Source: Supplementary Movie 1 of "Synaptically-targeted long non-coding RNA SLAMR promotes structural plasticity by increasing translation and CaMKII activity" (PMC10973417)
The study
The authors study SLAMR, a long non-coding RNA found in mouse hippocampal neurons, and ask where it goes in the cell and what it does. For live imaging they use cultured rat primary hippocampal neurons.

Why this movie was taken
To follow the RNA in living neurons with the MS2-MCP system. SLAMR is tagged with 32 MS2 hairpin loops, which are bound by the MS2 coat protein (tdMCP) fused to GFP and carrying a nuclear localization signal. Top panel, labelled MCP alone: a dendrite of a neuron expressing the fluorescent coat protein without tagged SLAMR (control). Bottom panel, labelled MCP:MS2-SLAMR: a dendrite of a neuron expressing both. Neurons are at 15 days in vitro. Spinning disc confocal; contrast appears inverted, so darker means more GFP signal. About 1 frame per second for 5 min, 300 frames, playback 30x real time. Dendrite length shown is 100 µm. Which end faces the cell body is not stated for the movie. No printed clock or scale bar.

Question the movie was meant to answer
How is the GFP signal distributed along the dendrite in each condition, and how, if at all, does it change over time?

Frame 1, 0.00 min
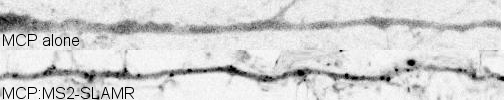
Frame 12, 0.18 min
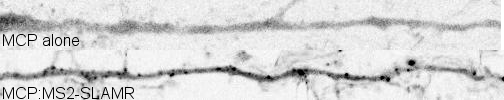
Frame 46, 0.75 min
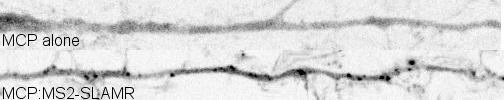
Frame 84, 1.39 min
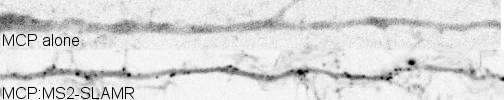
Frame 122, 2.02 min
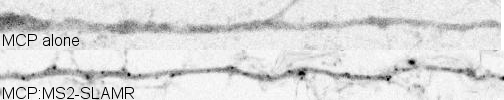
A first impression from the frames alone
A diffuse coat-protein patch contracts into one compact punctum, which then fades and leaves a thin remodelling process. Frames: at 0.00 to 0.13 min the patch is rounded and mesh-like, roughly 3 µm across, with a weak internal spot. By 0.42 to 0.70 min the patch has shrunk while the spot has become compact and strong. By 0.85 to 1.14 min a thin process leads away to the right, and by 1.27 min the punctum is weak. The notes recorded only the late fading. A rise in the spot while its surround shrinks is not what bleaching alone gives. Inference: a spine-like head, growth-cone-like tip or small sheet from a transfected neurite may be collapsing and concentrating tagged RNA or coat protein, which is then dispersed or moved. A focal shift from a broad structure to a thin one is the main rival. The patch touches the upper panel edge, so part of it may be cut off, and its link to this dendrite is not visible.

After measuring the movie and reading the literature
A fuzzy patch beside a dendrite collapses inward
In one place in one movie, a small glowing patch beside a nerve-cell branch shrinks within about a minute to a three-armed node whose already present bright spot roughly doubles and then dims, which looks like ordinary membrane remodelling, although the cause could not be tested.

The cause of this event could not be tested: there is no z-stack, no membrane marker, no uncropped field, and no similar structure in the coat-protein-alone panel. What follows is one event in one movie.

Just above a swelling of the labelled dendrite lies a fuzzy patch of coat-protein signal about 3 µm across. Over the first minute it changes. Its thresholded area falls from 156 to 84 pixels between frames 1-6 and 61-66, and its bleach-scaled signal without the spot falls by about a third. A compact spot in it roughly doubles, even in raw units (943 to 1,700 by frames 37-42), and is back at its starting value by frames 73-78 after bleach scaling. A thin process to the right gains signal about fivefold.

Two parts of the first description fail. The spot does not arise from the contraction: it is present from the first frames and moves about 0.9 µm inward. The remnant is a three-armed node that keeps remodelling, not a single process.

Simple artefacts do not explain it: no duplicated frames, flat background, drift below half a pixel, and sharpness elsewhere not in step. Several measurements do weigh against a clean collapse. Spot gain is only about half of patch loss, and the patch does not recover when the spot dims. The loss is uneven across the patch, and a blurred blob 7 µm away fades in an overlapping period. A local height change therefore stays open, at about one in four.

The best-supported reading is ordinary: a thin veil of a fine labelled process withdraws, leaving arms and a node where cytoplasm, perhaps with a granule, is thickest. One other process in the field gains and loses a similar veil over about frames 33-97, without this spot behaviour. RNA condensation is not shown, because coat protein alone also fills dendrites diffusely. Whose process it is remains unknown.

None of five other movies showed a second case in the few frames sampled; fuzzy patches in Movie 7 persist. That test is weak.

The paper does not report the event in the passages read. Fig. 2D shows the patch, unlabelled, in a still, and its kymograph follows only the shaft. The nearest known work I opened describes collapse-prone lamellipodial branch precursors in hippocampal neurons (PMC8714070); RNA granules in growth-cone veils and filopodia (PMC6139529) and at axonal filopodia (PMC9804286) are also known. What is left is a single unmarked instance.

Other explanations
1. Local tilt or height change, the patch leaving the optical slice while thin arms enter it: 25%. FOR: signal not conserved; the left blob fades in an overlapping window and the top-right disc falls to about 0.7; no z-stack. AGAINST: spot width steady while flux doubles; sheet, lower-right cluster and shaft not in step; the spot is already compact in early frames.
2. True concentration or fusion of RNA at the node: 8%. FOR: compact spot, flux doubles. AGAINST: no RNA-free marker; flux is back at its starting value within about 25-30 s; another off-shaft spot (topR2) shows a 2.8-fold peak in band-passed signal, probably a punctum moving into the window, so such rises are not unique.
3. Global focus, drift, bleaching, display scaling or splicing as sole cause: <5%. AGAINST: checks, and the raw rise of the spot.
4. Non-neuronal object (glial process, debris): cannot be excluded and overlaps the above; its link to this dendrite is not visible.

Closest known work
Nearest: PMC8714070 (opened, passages): in mouse hippocampal neurons, sheet-like lamellipodia are branch precursors and branches from them or from growth-cone splitting are at high risk of collapse. Same: unstable sheet-like protrusions. Differs: developing neurons, 10-min frames over 24 h, no RNA reporter.
PMC6139529 (opened, passages): beta-actin mRNA granules gather in the growth-cone central domain and make excursions into filopodia and lamellipodia. Same: RNA spots among veils and filopodia. Differs: Xenopus retinal axons; no collapse-with-brightening in the passages read.
PMC9804286 (opened, passages): axonal beta-actin mRNA docks at actin patches and near filopodia in hippocampal neurons. Same: spot at thin processes. Differs: endogenous mRNA, actin marker, no shrinking patch.
PMC6639396 (opened, passages): the same kind of tdMCP-GFP/MS2 reporter in dendrites; nothing on patch collapse in the passages read.
PMC12457675 and PMC4713067 (not opened, abstracts only): actin dynamics at neurite tips; lamellipodial protrusion/retraction cycles.
Left as new: only one unmarked event in which a reporter spot brightens briefly during such a collapse.

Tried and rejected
Global focus change: sharpness index in nine regions, not in step. Drift and splicing: negative. Bleaching only: spot flux rises in raw units, 943 to 1,700. Quantitative transfer of patch signal into the spot: not conserved. Punctum formed by contraction: rejected, present from the start. Single-arm ending: rejected, three arms. Comparison with MCP alone: not usable, no similar off-shaft structure in that panel. Difference maps of other movies: uninformative here.

